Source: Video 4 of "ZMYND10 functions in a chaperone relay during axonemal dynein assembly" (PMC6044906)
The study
The authors use CRISPR genome editing to make mice with mutations in Zmynd10, a gene previously linked to the human motile cilia disease primary ciliary dyskinesia, and study ciliated tissues from these mice to ask what the protein does in cells that build motile cilia.

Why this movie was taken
It is part of the basic description of the mutant mice. It shows a live coronal vibratome slice (400 µm thick in the methods) of brain from a Zmynd10 null mutant (p.L188del) at postnatal day 29, kept in culture medium. The cilia are those of ependymal cells lining the ventricle tissue. It is a single greyscale view by high-speed video microscopy, with no fluorescent marker mentioned. A companion movie shows a slice from a postnatal day 24 mouse with a mild mutation (p.M179del), used as the control. Frame rate, playback speed and scale are not given, and no clock or scale bar is visible in the frames supplied.

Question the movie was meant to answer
What do the cilia on the ventricle surface do in this mutant, and is there any sign of fluid flow beside them?

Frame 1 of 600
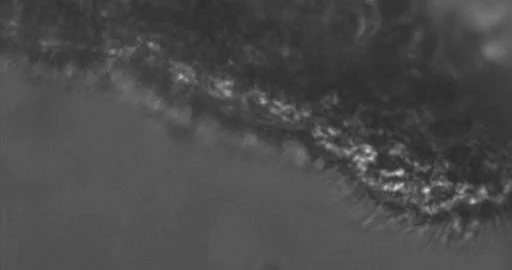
Ependymal cells line this brain ventricle as a single epithelial sheet, each normally carrying a tuft of motile cilia that reaches into the cerebrospinal fluid, here replaced by culture medium. In healthy ependyma, dynein arms along the ciliary microtubule doublets use ATP to slide the doublets against one another, so the cilia bend and, with coordinated beating, drive fluid along the wall. Those dyneins are preassembled in the cytoplasm before entering the cilium, and other work on ZMYND10 ties its loss to missing dynein arms and immotile cilia (PMC5895051). The movie therefore asks whether null mutant cilia can beat and move nearby fluid.

The mutant cells have clearly built cilia: fine, hair-like shafts project from the convex stretch of the ventricle wall, so loss of Zmynd10 has not prevented ciliogenesis or outgrowth there. Farther along the wall the surface carries soft, rounded projections, which could be out-of-focus tufts or swollen apical membrane of cells damaged by slicing. The contrast is unlabelled and shows no dynein, and one frame cannot separate a still cilium from one caught mid-stroke. The lumen is nearly empty, but a soft dark body lies against the rounded projections and a second lies farther out in the medium. Both are probably out-of-focus debris or cells, and they are better candidates for flow tracers than the faintest specks.

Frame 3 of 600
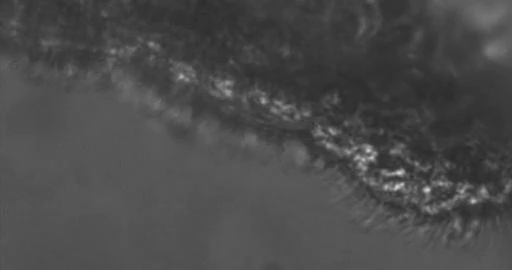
The mutant ependymal cilia hold their positions over these three consecutive frames: the shafts on the convex stretch of wall keep the same angles and spacing, with no bend travelling along them and no tuft sweeping as a group. The rounded projections farther along the wall also stay put. That is what would be expected of axonemes lacking working dynein arms, whose doublets cannot slide to make a bend.

The evidence is still weak, because the frame rate is not given. In other work, healthy ependymal cilia beat at roughly tens of cycles per second, so at high-speed capture two frame steps may cover only a small part of one stroke. A longer stretch is needed to tell immotile cilia from slow or paused ones.

The faint lumen specks noted earlier blur away without drifting, probably through image compression, so they are poor tracers and flow remains untested.

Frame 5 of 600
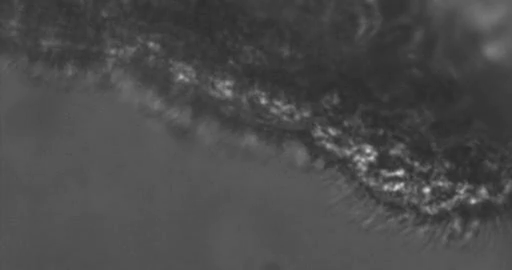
The mutant ependymal cilia still do not visibly move: the shafts on the convex stretch of wall keep the same tilt and spacing, and their tips stay put. The slight softening of detail between frames affects tissue and lumen alike, so it is not ciliary movement.

Many cells are sampled at once, which helps a little. Neighbouring tufts in beating ependyma are rarely all at the same point of the stroke, so some should be in its fast phase at any moment, yet none here shifts. This fits axonemes without working dynein arms, but five frames at an unknown rate still cannot exclude slow or occasional beating. The rounded projections are equally still, which suits either out-of-focus immotile tufts or swollen membrane. No particle drifts along the wall, so fluid flow remains untested.

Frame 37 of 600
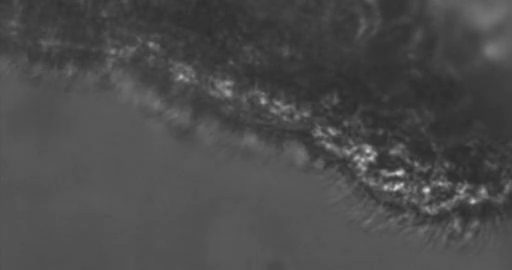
The mutant ependymal cilia remain still over a stretch more than thirty frames long. Shafts on the convex wall keep the same angle, spacing and curvature, and no bend passes from base to tip. The bright granular texture in the cells beneath them also holds its place, so cell and cilium are fixed relative to each other, with no tissue drift hiding a stroke. This strengthens the case for axonemes that cannot generate sliding, probably because functional dynein arms are missing, although slow or occasional beating is not yet excluded.

The medium is less still than the cilia. The soft dark body against the blurred projections and the one farther out in the lumen each creep about a tenth of a shaft length in nearly the same direction, toward the convex stretch. If both are suspended debris, a weak current could be carrying them, but it is too slow or too distant to rock the shafts.

Stillness alone does not identify the cause: cells short of ATP after slicing would also have motionless cilia. The control slice is needed to judge that.

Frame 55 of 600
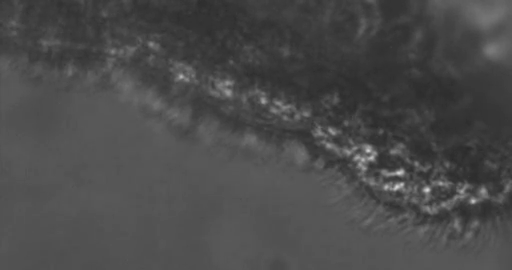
The mutant ependymal cilia still do not beat. On the convex wall, each shaft that can be followed keeps its tilt and tip position through these eighteen frames, with no slow lean building up and no twitch that comes and goes. The shafts also stay about equally distinct throughout, whereas a cilium sweeping through its fast stroke would tend to smear or shift between samples. Beating in step with the sampling could look frozen, but many cells would be unlikely to share exactly that rhythm, so real immotility is the simpler reading.

This continues to fit axonemes that were built but lack working dynein arms, though the movie cannot show the arms themselves. The rounded projections farther along the wall are just as still, and their identity remains open. The two soft dark bodies in the medium creep on by a small fraction of a shaft length, again toward the convex stretch. Nothing is swept along the surface, so this is not the fast transport expected of beating ependyma, but some weak background movement of the medium is likely.

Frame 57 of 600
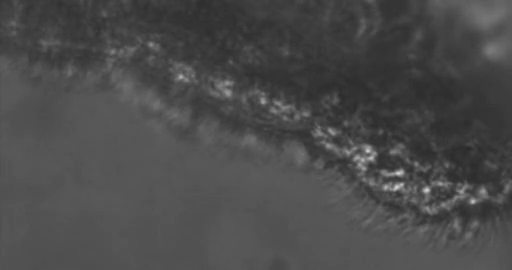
The mutant ependymal cilia remain motionless through these three consecutive frames. Shafts on the convex wall keep their tilt and tips, and the cells beneath them and the rounded projections farther along also stay in place, with only a faint change in sharpness that is no larger than frame-to-frame noise.

The cilia nevertheless stay extended from the surface instead of collapsing onto it. An axoneme's microtubule doublets and the links between them are stiff enough to hold a shaft out without motor force, so this posture fits a built but unpowered cilium. It does not separate missing dynein arms from dyneins that are present but inactive. So short an interval adds little against slow or rare beating, and no particle moves beside the wall to report flow.

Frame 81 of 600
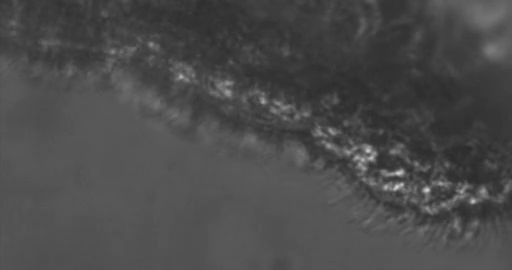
The mutant ependymal cilia still show no beat or twitch across these twenty-four frames, with shafts on the convex wall keeping their tilt and spacing. The rounded projections next to them also hold their places. If these are out-of-focus tufts, active beating would probably make their margins flicker or shift, so the stillness may extend beyond the sharply focused cilia. The one margin that changes does so because the soft dark body beside it is sliding over the projections, uncovering the medium it had shaded, which is slow passage of an object and not a stroke.

The lack of even a small residual movement is informative. In other work on primary ciliary dyskinesia, defects that spare some dynein arms often leave weak, stiff or twitching cilia, whereas combined loss of outer and inner arms usually abolishes beating. Another Zmynd10 knockout lacked both sets of arms in tracheal cilia and lost beating in its brain ventricles (PMC5895051). The stillness here fits that more complete loss, though this movie cannot show which arms are missing. The dark body out in the lumen creeps the same way, toward the convex stretch, so the medium may carry a slow drift that these still cilia are unlikely to drive.

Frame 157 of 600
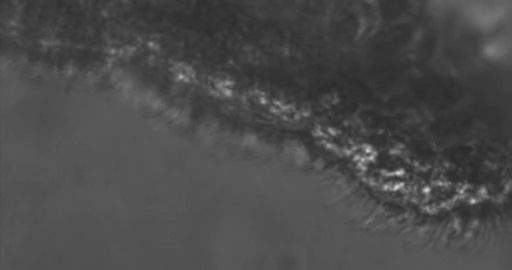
The mutant ependymal cilia stay immotile through the longest interval so far, seventy-six frames. Shafts on the convex wall keep the same tilt, spacing and reach, and the rounded projections farther along keep their places. A slow beat, or one that pauses and restarts, should by now have left some cilia in new positions. None is evident, so slow beating becomes less likely, although a brief twitch could still be missed.

This persistence fits axonemes that stay fully unpowered, probably because dynein arms were never properly assembled and loaded, rather than cilia resting between bouts of activity.

The soft dark spot in the lumen, by contrast, moves by about a quarter of a shaft length toward the convex stretch, while in-focus and blurred tissue alike stay fixed. It is therefore a real object in the medium and not dirt on the camera. The second dark body still shades the projections and has crept a little. A slow current or settling could move them, and cilia that do not bend are an unlikely source. In another Zmynd10 knockout, loss of ventricular ciliary beating goes with hydrocephalus (PMC5895051).

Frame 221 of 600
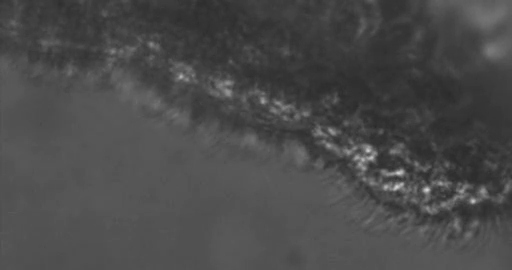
The mutant ependymal cilia remain immotile over another sixty-four frames. Shafts on the convex wall keep the same tilt, curvature and reach, and no cilium leans away and recovers. Cilia that rested and then restarted would be expected to show some displacement by now, so the continued stillness further favours axonemes that cannot generate sliding over a pause in beating.

The soft projections farther along the wall carry faint oblique streaks running from the surface into the lumen. This makes out-of-focus ciliary tufts more likely than swollen membrane, although the streaks are close to the limit of detail. If they are tufts, these cells have also built cilia that do not beat. One of them dims, but only because the soft dark body is passing across it.

That body and the dark spot in the lumen each advance about a fifth of a shaft length in a similar direction, toward the convex stretch. Two separate objects moving together suggest a slow drift of the medium, beside cilia that show no stroke able to drive it.

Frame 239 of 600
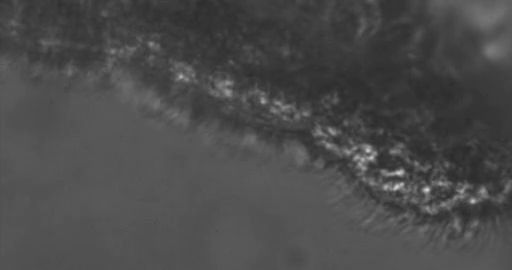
The mutant ependymal cilia stay immotile over these eighteen frames. Shafts on the convex wall keep their tilt and spacing at each step, with no recovery or power stroke between them, and the probable out-of-focus tufts farther along hold their outlines. The ciliary border varies about as little as medium containing no cilia, and less than the bright granular cells beneath it, where no motile cilia are expected. A beating epithelium should show the reverse, with the cilia the most changeable structure in view. This fits axonemes with no dynein-driven sliding, although the missing arms themselves remain an inference.

The medium gives little sign of being pumped over so short a stretch: its broad, soft shadows stay in place, and the dark spot in the lumen moves on only slightly in the direction it has been taking. Without a beating surface, material near these cells would probably move only by diffusion, settling or outside disturbance, and the slow creep of the spot is compatible with any weak steady source of that kind.

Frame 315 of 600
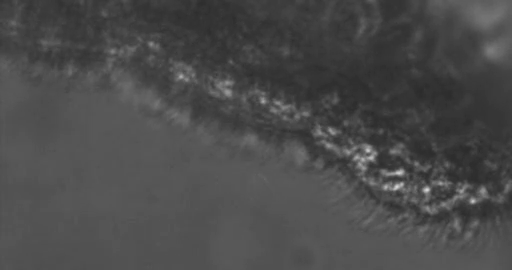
The mutant ependymal cilia remain immotile over another seventy-six frames. Shafts on the convex wall keep their tilt, spacing and reach, and the probable out-of-focus tufts farther along stay in place, so no group of cells has begun to beat. More than half the recording has now passed without a visible stroke, which makes rest between bouts of beating a poor explanation and still fits axonemes without dynein-driven sliding.

The medium now offers two tests of flow, and they differ. A very faint, thin fleck just off the tufts, as long as the ciliary shafts, comes into clearer focus during this interval. It swings partway toward the line of the wall while staying in nearly the same place, as a shed cilium or a strand still tethered to the tufts might. The soft dark bodies, both out of focus, keep creeping toward the convex stretch, each by about a quarter of a shaft length. A slow drift at other depths, with little or none close to the wall, would explain both, and neither resembles the sweeping transport expected beside beating ependyma.

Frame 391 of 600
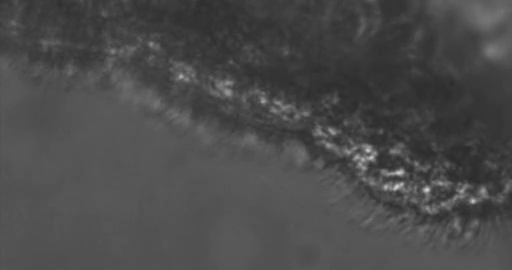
The mutant ependymal cilia remain immotile across another seventy-six frames. Shafts on the convex wall keep their tilt, spacing and reach, and the probable out-of-focus tufts show no repeated sweep. One tuft grows brighter and clearer, but because the soft dark body that had been lying across it is moving on and fading, not because its cilia have changed. Nearly two-thirds of the recording has now passed with no visible beating, in keeping with axonemes whose doublets are not being driven to slide, most likely because dynein arms are missing.

The thin fleck off the wall fades in and out, but whenever it can be made out it lies in nearly the same place, its visible length somewhat shorter, as if tipping out of the focal plane. A free cilium or debris beside beating ependyma should have been carried away, so there is no strong current close to the wall, unless the fleck is tethered. The dark spot farther out still creeps toward the convex stretch, by about a fifth of a shaft length, so the medium as a whole cannot be called still.

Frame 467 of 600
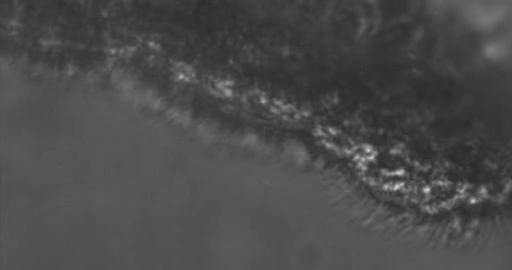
The mutant ependymal cilia remain immotile over another seventy-six frames. Shafts on the convex wall keep their tilt, spacing and reach, and the probable out-of-focus tufts farther along hold their places. More than three-quarters of the recording has now passed without a visible stroke, so this interval extends the case for axonemes with no dynein-driven sliding rather than adding a new kind of evidence.

The thin fleck off the wall can be made out again at several moments, including the last, when its visible part has shortened to about half or less. It makes no clear progress along the wall, so it is probably tilting out of the focal plane. If it is suspended debris or a shed cilium, that would suit diffusion in nearly still medium better than transport by beating cilia. The dark body over the tufts has nearly faded away, and the dark spot in the lumen has slowed, advancing only about a tenth of a shaft length. The drift is therefore weak and uneven, which suits an outside disturbance or settling better than a steady ciliary pump.

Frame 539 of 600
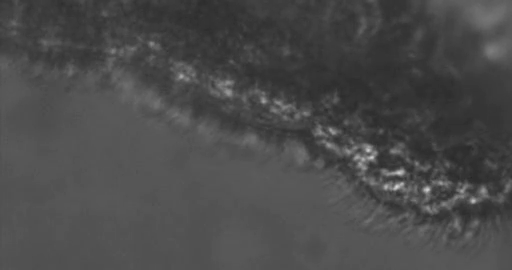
The mutant ependymal cilia remain immotile over these seventy-two frames. Shafts on the convex wall keep their tilt, spacing and reach, and the probable out-of-focus tufts hold their places, with only faint, directionless variation in contrast. With about nine-tenths of the recording now past, no cell has visibly begun to beat, as expected if the axonemes permanently lack dynein-driven sliding.

The changes are in the medium. The thin fleck off the wall is faintly visible at the start, shrinks to a barely traceable point, and then can no longer be made out, without being seen to travel along the surface. If it is suspended debris or a shed cilium, it probably tumbled or diffused out of the focal plane, which needs no ciliary pumping, though it could also have dropped below the noise. The dark body that crossed the tufts is no longer distinguishable either. The dark spot in the lumen moves again, by about a quarter of a shaft length and now more directly toward the convex wall. A slow background movement therefore continues beside cilia that do not beat.

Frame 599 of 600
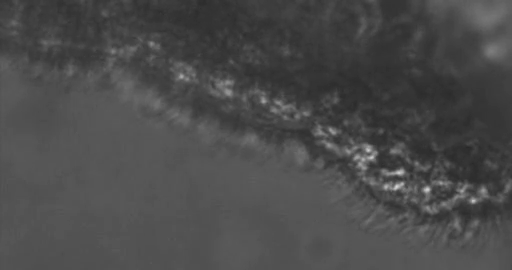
The mutant ependymal cilia stay immotile to the end of the recording. Over these last sixty frames, shafts on the convex wall keep their tilt, spacing and reach, and the probable out-of-focus tufts farther along hold their places. The small differences in sharpness affect cells and cilia alike and do not build into a stroke.

Across the movie, then, these cells have built and kept extended cilia, but no beat, twitch or restart is visible in any of them. This separates ciliary outgrowth from motility, and most likely reflects axonemes that never received working dynein arms. The arms themselves were not imaged, and ruling out loss of ATP or slicing damage depends on the control slice beating under the same conditions.

No particle is swept along the wall. The soft dark spot in the lumen does keep creeping toward the convex stretch, by about a sixth of a shaft length in this interval, and is broader than when it first came fully into view, so it is probably leaving focus. The medium therefore shows a slow drift but no sign of transport driven by the cilia, and a weak current near the wall cannot be excluded.

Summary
Ependymal cells normally propel cerebrospinal fluid with tufts of cilia that bend when axonemal dynein arms slide the microtubule doublets. In this Zmynd10 null slice, the cells have built cilia and kept them extended, but no beat, twitch or restart appears in frames 1–599. On the convex wall, shafts keep their tilt, spacing and reach at frames 55, 157, 391 and 599. The softer projections farther along, probably out-of-focus tufts, also hold their places. No frame rate is given, so times are frame numbers. The likely cause is axonemes without working dynein arms, as in another Zmynd10 knockout (PMC5895051), though the arms were not imaged here.

The medium is not completely still. One soft dark spot creeps toward the convex wall throughout (frames 1–599), covering roughly one and a half to two shaft lengths. A second dark body crosses the blurred tufts in much the same direction until it fades (about frames 1–470), dimming one tuft as it passes. The tissue stays fixed meanwhile, so these are probably out-of-focus particles in a slow drift.

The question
The mutant cilia are immotile. The movie answers this clearly for the cilia in focus (frames 1–599) and less securely for the blurred tufts. The companion control shows what motion would look like: its ciliary border changes several times more than its medium, with a rhythm of about 18 frames, and a particle is carried about 55 µm past the wall in under 80 frames. Here the shafts change about as little as empty medium. Because that control slice beats, slicing alone need not stop cilia, although damage to this particular slice is not excluded.

The flow answer is partial. Nothing is swept along the wall, and a thin fleck close to the tufts turns and tips in place (clearest in frames 272–467). The two dark bodies do drift, however, so still medium cannot be claimed. With no beating visible, settling, convection or flow from outside the field are likelier causes than local cilia. Without scale or frame rate, the drift speed is unknown.

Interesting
1. The two dark bodies drift at similar pace and in similar directions, while the fleck near the wall barely travels. A weak current away from the wall would explain this, but so would settling together with a tethered fleck. I am confident the bodies move, but unsure why. Beads could be tracked at several depths in mutant, control and fixed slices.

2. The cilia remain numerous and upright on the convex wall at postnatal day 29, so beating seems unnecessary for keeping them there. Cilia number was normal in another Zmynd10 knockout (PMC5895051), but this movie cannot show that number or length is normal here. Scanning electron microscopy or acetylated tubulin staining across ages would test this.

3. Shafts tilt differently along the convex wall. In other work, flow helps align ependymal cilia (PMC7790191), so alignment might be disturbed here. My confidence is low, because wall curvature or slicing could produce the same tilts. Basal foot orientation by electron microscopy, or basal body markers in whole mounts, could be compared with controls.

